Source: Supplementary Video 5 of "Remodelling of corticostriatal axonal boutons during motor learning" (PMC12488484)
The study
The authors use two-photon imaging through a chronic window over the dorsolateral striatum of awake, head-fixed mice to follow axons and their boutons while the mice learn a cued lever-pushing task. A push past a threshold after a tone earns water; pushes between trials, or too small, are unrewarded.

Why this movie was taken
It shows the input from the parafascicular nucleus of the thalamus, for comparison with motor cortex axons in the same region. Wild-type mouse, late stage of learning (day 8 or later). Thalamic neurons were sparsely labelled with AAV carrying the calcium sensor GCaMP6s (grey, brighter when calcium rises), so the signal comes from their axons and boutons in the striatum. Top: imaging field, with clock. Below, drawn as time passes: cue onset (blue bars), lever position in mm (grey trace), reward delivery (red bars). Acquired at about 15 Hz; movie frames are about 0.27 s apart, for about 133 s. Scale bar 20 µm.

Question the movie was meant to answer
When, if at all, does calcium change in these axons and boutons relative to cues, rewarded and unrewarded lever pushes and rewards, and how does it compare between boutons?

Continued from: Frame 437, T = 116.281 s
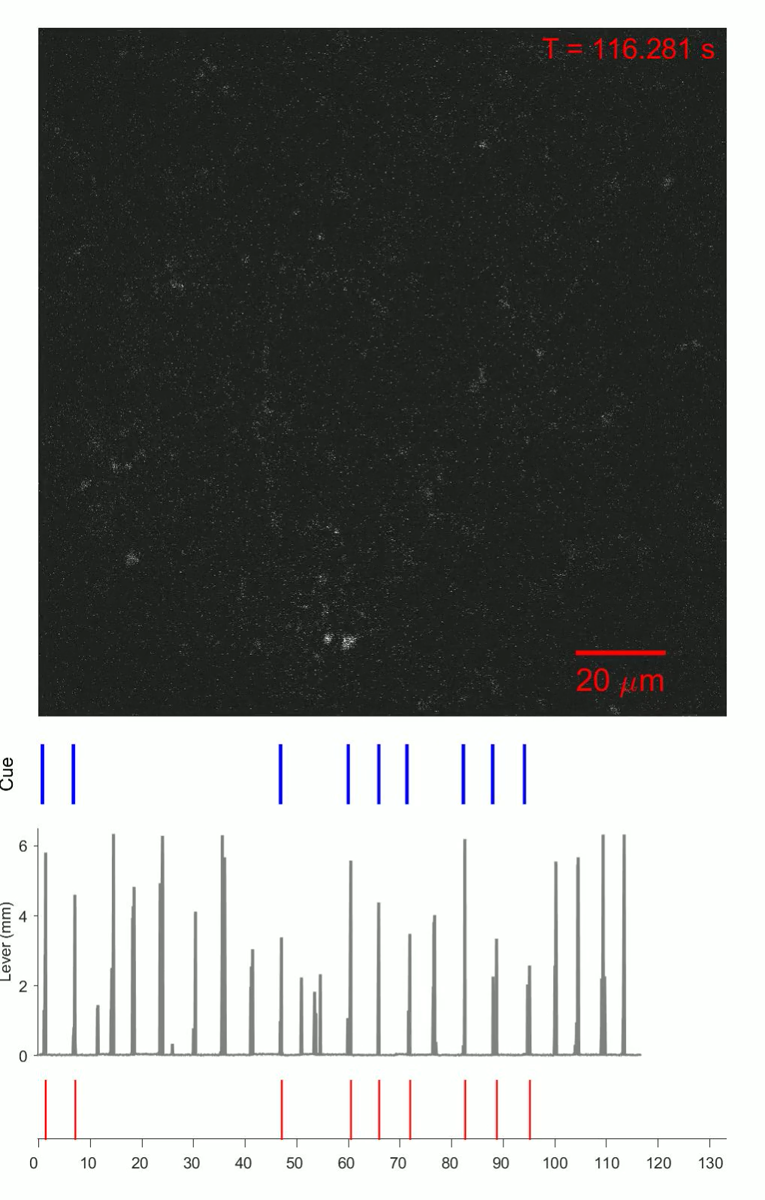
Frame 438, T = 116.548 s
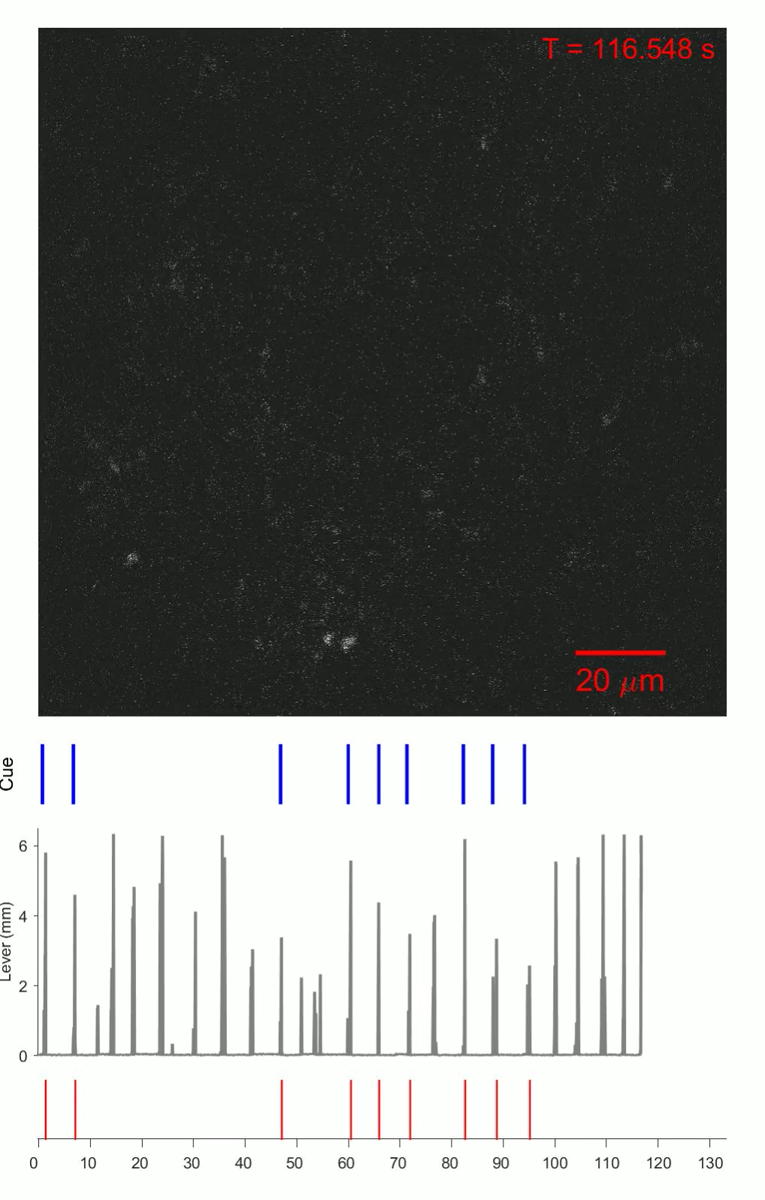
The parafascicular axons remain quiet as the mouse launches another uncued push, driving the lever from rest to about 6.3 mm within this interval. Boutons across the arbor stay near baseline, no linking shafts emerge, and the persistent pair is unchanged; differences among faint boutons are within noise. The lever has not yet returned, so sensor lag could still hide spikes fired with the movement itself.

The period before the push is more informative. The arbor was silent in the densely sampled 3 s leading up to it, so these axons show no build-up of strong firing before a self-initiated push. The signal that launches this movement probably comes from elsewhere, perhaps motor cortex, which is not imaged here.

The preceding full-sized push also went unrewarded without a strong response, so a missing reward alone does not appear to recruit this input. Without a cue, however, the mouse may not have expected water.

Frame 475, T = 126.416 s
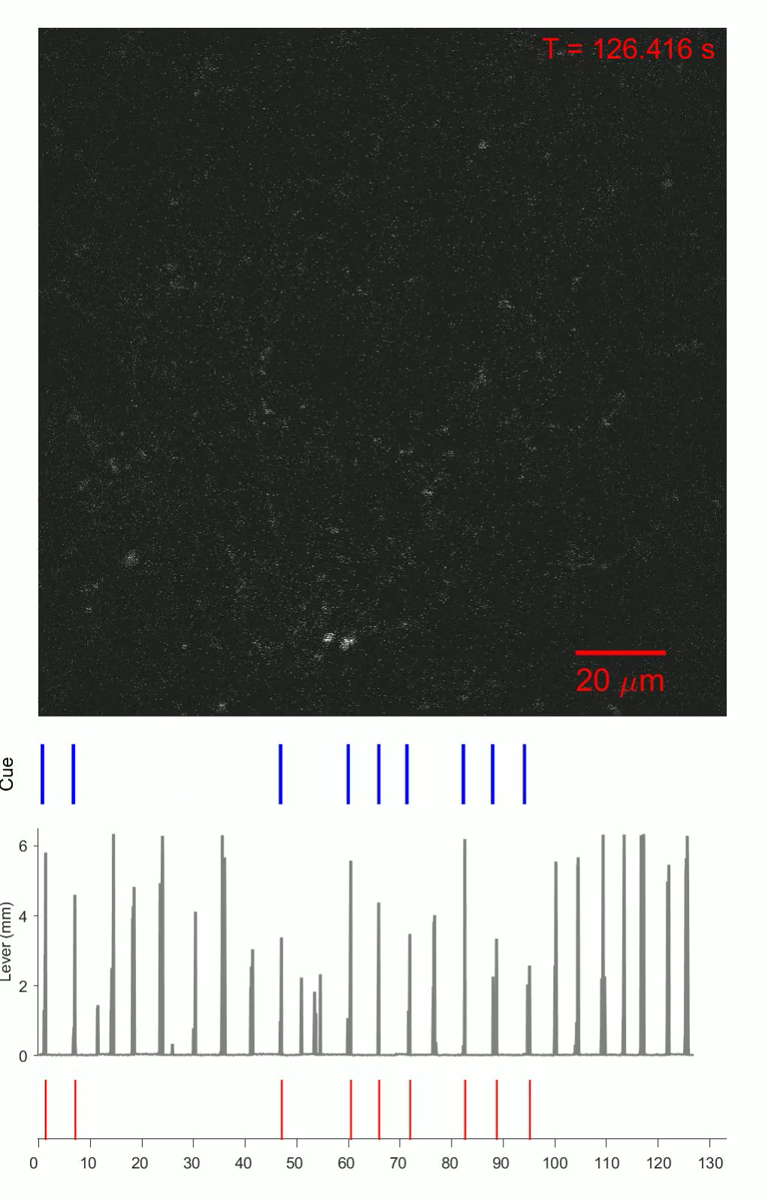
The parafascicular axons stay nearly quiet through another bout of uncued, unrewarded pushing. The push launched at 116.5 s was followed at once by a second full-sized stroke, yet boutons stay within about 2% of a rewarded response above baseline over the next 2.5 s, so the spikes I thought sensor lag might hide were not a strong burst. Around the 5.4 mm push near 122 s calcium lifts by only about 4% of a rewarded response, and it has settled by about 123.5 s. About 0.8 s after the latest 6.3 mm push, boutons are again very slightly raised together, but no shafts emerge; a later response remains possible. These faint rises probably reflect a few spikes around the pushes.

The mouse is pushing vigorously, so disengagement is an unlikely reason for the weak response, and general arousal that rises with effort seems a weak drive. Familiar boutons, including the persistent pair, remain in place, arguing against lost focus. Reward-related drive, such as water or licking, still fits best, though the cue's contribution remains unseparated.

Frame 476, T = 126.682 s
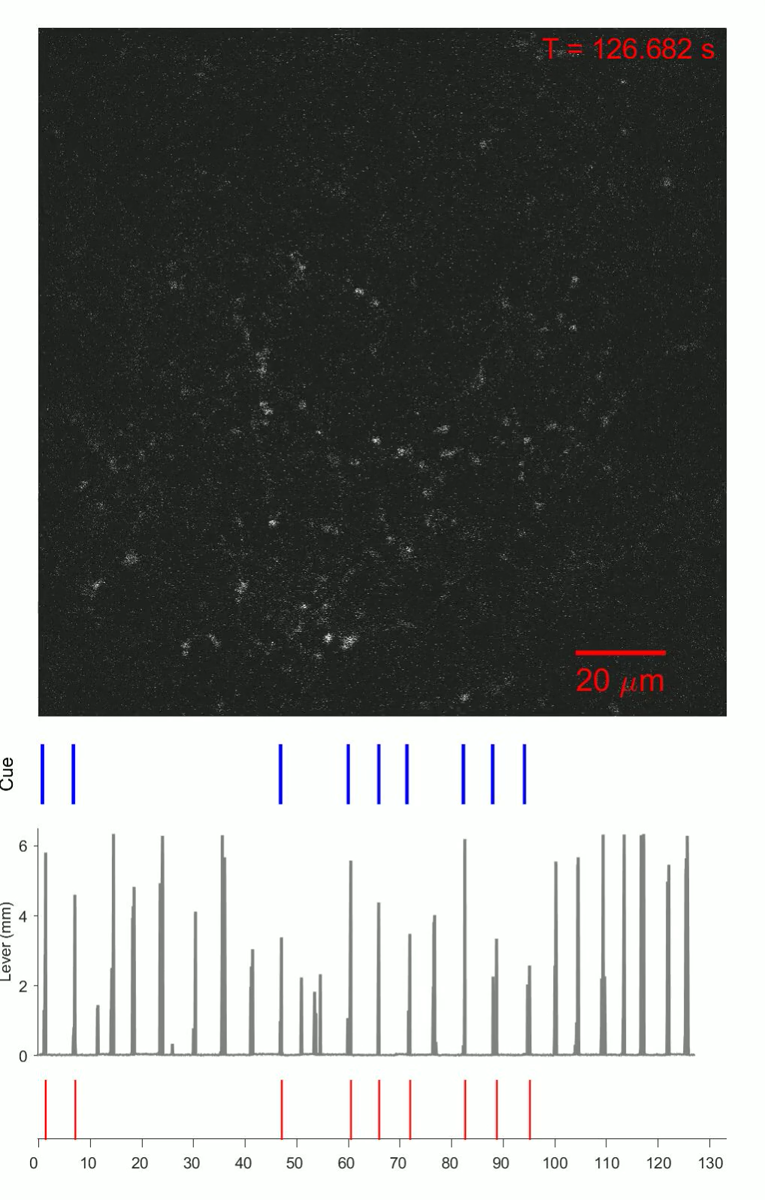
The parafascicular axons fire again without a cue or reward, realising the delayed response left open in the last note. Within one frame interval calcium rises in boutons across the arbor, including many that were at baseline. The rise is about a quarter of a rewarded response and shafts remain faint, so this is probably the start of a response or a short burst. The broad synchrony again suggests shared spikes invading many branches of one or a few axons, while the persistent pair hardly changes.

The lever is at rest, about 1 s after the 6.3 mm push, much as in the uncued event near 25 s and at a shorter lag than the main climb near 78 s. Sensor lag is too short for spikes during the push to explain this. The paired strokes near 36 and 117 s evoked almost nothing, so repeated pushing is not sufficient. Delivered water cannot be the only drive; licking in expectation of it, another unrecorded movement or a brief change in arousal could be, though spontaneous firing remains possible.

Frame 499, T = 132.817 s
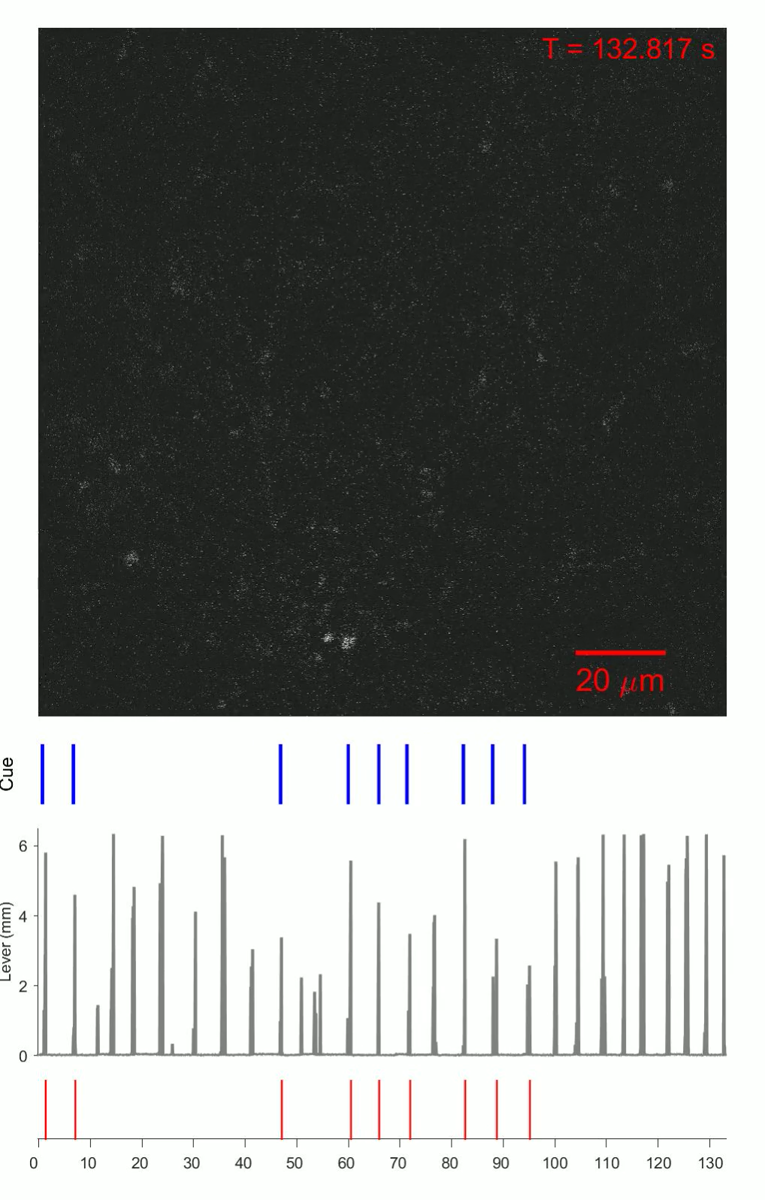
The parafascicular axons fired only briefly in this latest uncued event. Boutons peak at 126.9 s at less than a third of a rewarded response and are already dimmer at 127.7 s, shafts never become plain, and little remains by 128.8 s. GCaMP6s decay after a short burst can explain this fall, whereas several rewarded responses were renewed about 3 s after water. Reward or drinking therefore probably prolongs firing, although something else can start it.

A 6.3 mm uncued push near 129.3 s brings only a faint rise at 129.6 s, and the arbor is dim at 130.7 and 131.8 s, again separating movement from strong firing. The final push, at about 132.6 s, is too recent to judge.

Across the session, all nine rewarded pushes were followed by strong shared calcium rises, while uncued pushes were followed by faint rises or none. The exceptions near 25, 78 and 126.7 s show that the link to reward is not exclusive, and cue context and licking remain unseparated from reward. Most boutons rise together with different gains. The persistent pair, still bright, does not follow, and one member dims after every reward, probably through a focal shift; the pair may belong to an unrecruited axon.

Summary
Parafascicular thalamic axons carry spikes into the dorsolateral striatum. Each spike admits calcium into boutons, where it triggers glutamate release and brightens GCaMP6s. At 0 s the arbor was near baseline, apart from scattered boutons, including a persistently bright pair. All nine rewarded pushes, at about 1.3, 7, 47, 60.3, 66, 72, 82.4, 88.5 and 95 s, were followed by strong calcium rises across many boutons, with linking shafts rising alongside at less than half the amplitude. Most responses came in two or more volleys, some lasting 3 s or more after reward, so firing was probably renewed, perhaps during drinking, then faded as calcium cleared with a time constant of 1 to 2 s. Most uncued, unrewarded pushes, including full-sized ones, evoked either nothing detectable or faint shared rises of at most about a fifth of a rewarded response. Three exceptions began one to two seconds after pushes, near 25, 78 and 126.7 s, at full, about two-thirds and under one-third strength. Broad synchrony suggests spikes shared by branches of one or a few co-active axons. At 132.8 s the arbor was again quiet and the pair still bright.

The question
The movie answers partly. Strong calcium rises follow rewarded pushes: boutons are low at 88.5 s, after the cue and initial movement, but raised together at 89.1 s, about half a second after reward. Cues evoke no strong immediate response. Densely sampled quiet from 113.3 to 116.3 s shows that a full-sized push alone is insufficient, although faint rises near 14.9, 30.7 and 105 s show that pushes can be accompanied by a few spikes. The events near 25, 78 and 126.7 s show that cue and reward are not required. Most boutons rise together with different gains: one shared time course accounts for about 94% of the variance between sites. The persistent pair does not follow it. Every reward followed a cue and push, and licking was unrecorded, so their contributions remain unseparated. One field and sensor lag limit exact onsets.

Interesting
1. Strong firing is not locked to the push. Responses began a few tenths of a second to about 0.8 s after reward, the largest volley sometimes came 3 s later, and uncued events lagged their pushes by one to two seconds. Licking or expected water may recruit these axons. Confidence is moderate that firing is not locked to the push, low for the cause. Lick recording, with omitted and free water, would test it.

2. Rewarded firing often comes in repeated volleys, perhaps because consumption renews thalamic drive, but the third and sixth responses were nearly as brief as the uncued event near 25 s. Confidence is low to moderate, with only three uncued events. Varying water volume and drinking time, or recording parafascicular spikes, would test it.

3. One member of the persistent pair dims by about 7 to 18% after every reward but not after uncued pushes, together with a change in which branches look sharp. A small focal shift during drinking probably causes this, which would also mean that the uncued events lacked that movement and may not involve vigorous licking. The pair itself may belong to another axon, or hold high resting calcium that masks rises. Confidence is high that the dimming is reward-linked, moderate on focus, low on the pair's identity. A calcium-independent second label, a lick sensor and axon reconstruction would separate these.

